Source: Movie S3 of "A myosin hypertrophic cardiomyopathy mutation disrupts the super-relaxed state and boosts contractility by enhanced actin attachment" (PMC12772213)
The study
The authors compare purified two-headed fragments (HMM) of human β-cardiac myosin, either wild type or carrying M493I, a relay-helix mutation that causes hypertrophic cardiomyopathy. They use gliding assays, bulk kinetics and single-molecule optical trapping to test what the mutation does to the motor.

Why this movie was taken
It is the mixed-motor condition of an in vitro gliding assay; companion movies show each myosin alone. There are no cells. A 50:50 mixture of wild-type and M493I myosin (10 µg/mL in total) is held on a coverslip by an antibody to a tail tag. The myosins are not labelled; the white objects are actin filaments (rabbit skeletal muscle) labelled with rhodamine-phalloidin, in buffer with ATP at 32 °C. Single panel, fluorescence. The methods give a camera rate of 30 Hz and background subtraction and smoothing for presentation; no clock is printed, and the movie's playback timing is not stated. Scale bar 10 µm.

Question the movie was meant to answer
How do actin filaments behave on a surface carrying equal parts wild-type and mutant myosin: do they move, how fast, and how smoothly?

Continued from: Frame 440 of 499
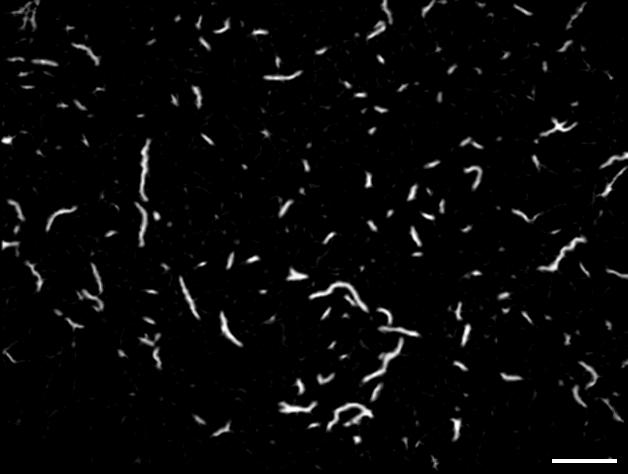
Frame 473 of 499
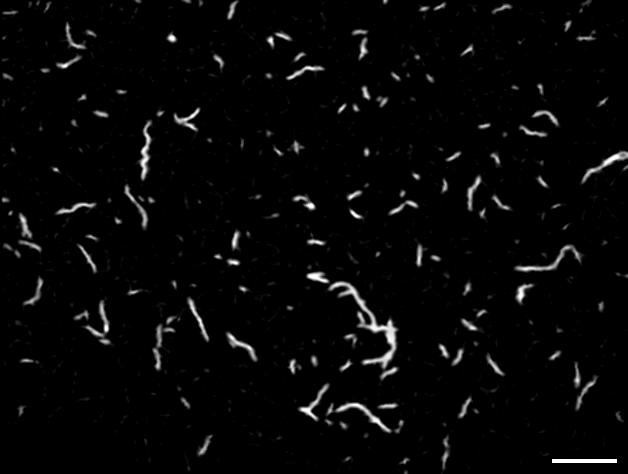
The mixed motors keep sliding traceable filaments about 3–3.5 µm in 33 frames, with no run-down near the end of the movie. The most crowded patch is a good test of contact drag. One filament glides down through another that is moving sideways, and the long central filament's front slides into the same crossing. The sideways filament still advances about 3.5 µm, so actin contacts do not visibly hold it. The branched shape left behind is again several filaments meeting, though their individual ends become hard to follow.

The long vertical filament becomes more wavy, but it does so by following a winding path. Its bends stay at the same places on the surface while the filament slides more than 3 µm through them, and new bends are added where the tip turns. Its ends now advance almost equally and its length along the curve stays near 10 µm. The tip is therefore probably weaving from head to head and leaving a path that the rest must follow. A buckle pushed along by an uneven load should shift or grow, and these do not, so this waviness is no sign of patches of slower M493I heads.

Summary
Unlabelled two-headed β-cardiac myosin fragments, half wild type and half M493I, are tethered to glass and use ATP to pull on phalloidin-stabilised actin. Tethered heads cannot travel, so the actin slides, presumably pointed end first. A filament spanning many heads averages their pushes and drags. From frame 8 to 31 it is clear that the actin glides, and neighbours moving in opposite directions exclude flow. Filaments then keep to about 0.1 µm per frame to the end, with no visible run-down. Leading tips set each path, probably by swinging until the next head catches them, and the rest follows through nearly fixed bends (frames 50–126, 210–281, 440–473). Branched, tangled or apparently broken shapes that could be traced prove to be separate filaments meeting and parting (frames 126–186, 330–387, 413–440). Free heads capture a new filament from solution and lay down about 10 µm of it (frames 287–320). Real times are unknown because playback timing is not given.

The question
Do they move? Yes: over 99% of the compact filaments that could be followed glide. How smoothly? Steadily: near-halts are under 1% of the tracked time, reversals are almost absent, and short and long filaments keep similar paces. Pauses shorter than a few frames could be hidden by smoothing. How fast? About 0.097 µm per frame (median), against 0.31 on wild type alone and 0.088 on M493I alone in the companion movies. If the three share a frame interval, which is not stated, the mixture runs at about a third of the wild-type pace and only about 10% above the mutant. Two motors that load each other equally should give roughly the midpoint, about 0.2, so M493I appears to dominate. Thirty frames per second would make wild type faster than 9 µm/s, so frames were probably skipped or averaged; about five per second would fit the published 1.69 µm/s for wild type on an antibody surface (PMC12597268) and put the mixture near 0.5 µm/s.

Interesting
First, the mixture is as smooth as either motor could make it, yet almost as slow as M493I alone. Heads that stay attached longer would brake evenly like this without pinning or tearing. The slow pace is clear per frame, but the cause is inferred. A series of M493I fractions, with attachment times measured for each motor, would test it.

Second, the long vertical filament's front lags its rear slightly between frames 413 and 440 as small kinks form, then it slides through the same fixed bends until 473. I am fairly sure of the fixed path, less of the early lag. Tracking both ends of many long filaments on each surface would show whether mixed motors load filaments unevenly.

Third, an isolated short filament curls to about 1 µm across between frames 338 and 358 and leaves on a nearly opposite heading; a second short one folds similarly by 387. I am fairly sure of the first curl, less of its cause; a briefly held tip is possible. Curl frequency across motor densities and ATP concentrations would test whether slow detachment matters.

